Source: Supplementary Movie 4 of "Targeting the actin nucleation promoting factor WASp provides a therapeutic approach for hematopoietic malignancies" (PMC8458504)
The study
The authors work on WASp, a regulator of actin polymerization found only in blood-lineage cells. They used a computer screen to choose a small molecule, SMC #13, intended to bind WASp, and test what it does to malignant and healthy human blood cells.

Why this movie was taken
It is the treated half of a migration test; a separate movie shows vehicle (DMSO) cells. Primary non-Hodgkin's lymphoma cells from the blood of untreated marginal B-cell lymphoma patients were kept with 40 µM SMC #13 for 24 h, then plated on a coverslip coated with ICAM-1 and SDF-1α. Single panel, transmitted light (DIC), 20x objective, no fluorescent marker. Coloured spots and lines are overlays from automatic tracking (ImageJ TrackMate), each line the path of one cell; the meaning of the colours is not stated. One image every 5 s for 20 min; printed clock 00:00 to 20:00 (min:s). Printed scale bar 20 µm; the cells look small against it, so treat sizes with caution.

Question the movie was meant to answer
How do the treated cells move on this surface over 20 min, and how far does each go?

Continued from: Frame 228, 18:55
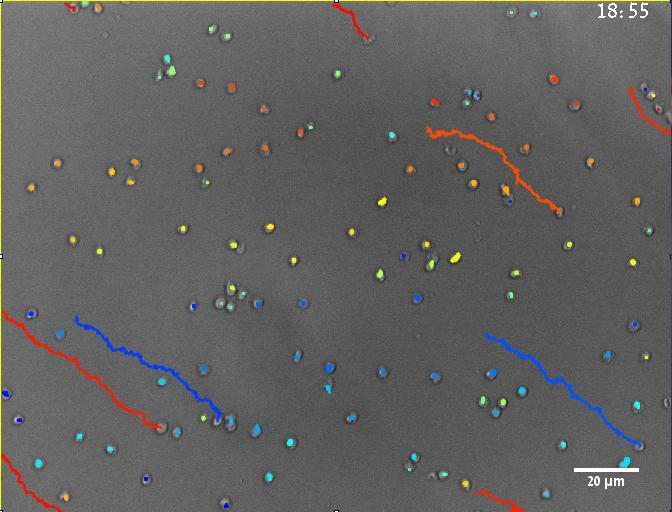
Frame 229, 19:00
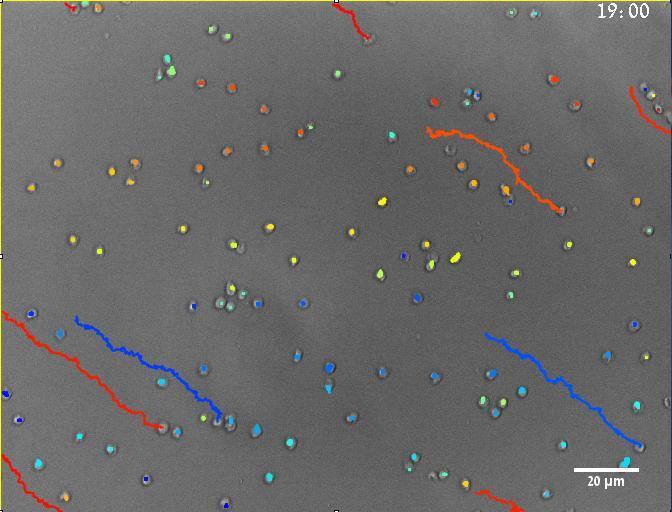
The lymphoma cells barely change over these 5 s: the resident majority stays anchored and compact, and no resident starts to travel. The left-edge, upper-centre and right-middle cells shift roughly a sixth to a quarter of a cell diameter, mainly rightward and only just above tracking jitter. The early-left cell stays beside its anchored neighbour and the top-edge arrival hardly moves, so local contact or grip may be holding them, or they may simply be between steps.

The small faint bodies near the upper-left border and beyond the upper-centre cell also appear to shift rightward by a similar amount. If they are debris, this fits weak flow, but so small a step is slight evidence. Slow crawling limited by LFA-1 release remains possible. The left-edge cell, now close to a stationary neighbour, stays round without a resolved leading edge, so WASp's contribution remains undetermined.

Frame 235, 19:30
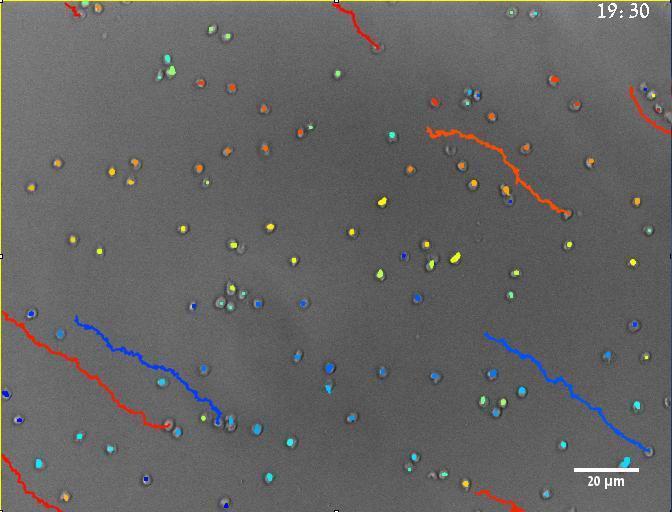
The travelling lymphoma cells keep their uneven pace while the resident majority stays anchored and compact. Over 30 s the top-edge arrival gains a little over one cell diameter, mostly early, and the right-middle cell about one in small successive steps. The upper-centre cell gains about two-thirds, while the early-left cell only slips slightly down its anchored neighbour's side. The recent arrival at the upper-left border also advances nearly one diameter.

The left-edge cell now meets a stationary neighbour and edges right and slightly upward, against its long downward course, without visibly displacing it. This is the third such detour, so immobile cells act as firm obstacles; crawling around them or being deflected in weak drift would look alike.

The faint body near the upper-left border does not continue rightward, so its small step in my last note was probably jitter and not evidence of flow. Shared headings still allow drift. The movers remain round without a resolved leading edge, leaving WASp's contribution undetermined.

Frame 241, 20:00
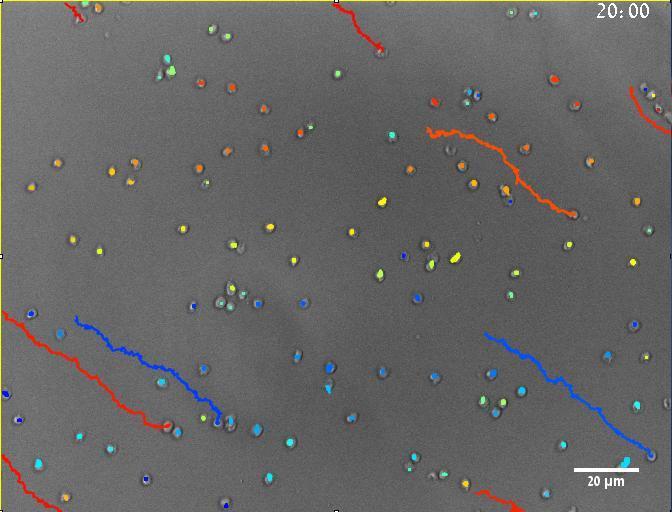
The lymphoma population ends as it began, with most cells anchored and compact and only a few travelling. Over these last 30 s the upper-centre cell creeps about two-thirds of a diameter rightward, the top-edge and upper-left arrivals gain roughly half, and the right-middle cell gains about half, mostly downward before it nearly stops. The left-edge and early-left cells stay put beside anchored neighbours, so what I called the left-edge cell's detour now looks more like arrest on contact.

Over 20 min, nearly all of the roughly one hundred cells went nowhere measurable, while the longest paths reached some 15 to 17 diameters, nearly parallel. A motility failure after SMC #13 would fit the still majority, probably through weakened WASp–Arp2/3 protrusion, but firm LFA-1 anchoring, poor viability or naturally low motility would too. The travellers may be residual crawlers, but their common course, which small faint bodies also followed, makes poorly attached cells drifting and snagging the more likely reading. A still-fluid control, with viability and adhesion tests, would be needed to separate these.

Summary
In lymphocytes generally, SDF-1α signalling through CXCR4 activates LFA-1 to grip ICAM-1 and, through Cdc42 and WASp, drives Arp2/3 actin protrusion, while myosin II retracts the rear. Crawling requires these to be coupled in a polarized cell. Here, after 24 h with SMC #13, the roughly one hundred lymphoma cells begin compact and mostly unpolarized (00:00), and nearly all stay in place to 20:00. Only about half a dozen travel by 03:05, one of which appeared abruptly beside a resident at about 00:55; no further resident clearly joins them. Later movers enter across the borders, at the lower left by 10:55, the top by 15:25 and the upper left by 18:55. Travellers pause and restart separately (06:25 to 12:15), yet share a heading. Small faint bodies, probably debris, go the same way: one from 00:00 to about 04:00, one that advances while the cell behind it waits (06:45 to 08:45), and one entering near 16:40. No mover shows a resolved leading edge or uropod. Drift of weakly held cells is therefore the more likely reading of much of this movement, though residual actin-based crawling is not excluded.

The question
The movie answers clearly how far the cells go. Comparing 00:00 with 20:00, well over 90% stay within about their own diameter. The four longest paths run roughly 14 to 18 cell diameters, about 50 to 65 µm by the printed bar, which may understate distance because the cells look too small against it. That is around 3 µm/min, in uneven steps (06:45, 12:15, 15:35, 20:00).

The vehicle movie shows that this stillness is not simply how these cells behave in the assay: about half of its tracked cells had gone two diameters or more by 05:00, against about six of roughly a hundred here. But the vehicle cells also share a lower-right heading and swing steeper together by some 45 degrees over about ten minutes, and small bodies drift there too. So the comparison fits impaired crawling, as WASp loss impairs T-cell chemotaxis to SDF-1α [PMC4604493], but also treated cells being held more firmly against a drift present in both. With one movie of each, viability, adhesion and still-fluid controls are needed.

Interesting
1. All sustained paths run toward the same side, in treated and vehicle cells alike, and small bodies go with them. This probably means weak flow or a tilted surface; a chemokine gradient is less likely. Mouse marginal zone B cells crawl up a shear flow on ICAM-1 [PMC5741619], but if the bodies mark a flow here, the cells go with it, not against it. Fairly sure of transport, unsure of its source. Test with fixed cells or beads, a levelled and rotated chamber, and CXCR4 blockade.

2. The population is almost all-or-none: travellers persist while residents are not recruited. Cells may differ in WASp content, active LFA-1 or viability, or healthy cells may be mixed in. Sure of the split, unsure of its cause. Test by tracking with a viability dye and B-cell markers, then staining the same cells for WASp, F-actin and active LFA-1; gentle washing would show which cells are anchored.

3. Travellers slow, turn or stop beside anchored neighbours, which do not move; the early-left cell slips past one at 12:15, but it and the left-edge cell halt beside others near the end. This could be cell adhesion or simple obstruction. Low confidence, with few encounters. Test with inert cell-sized obstacles, adhesion-blocking antibodies and higher magnification.

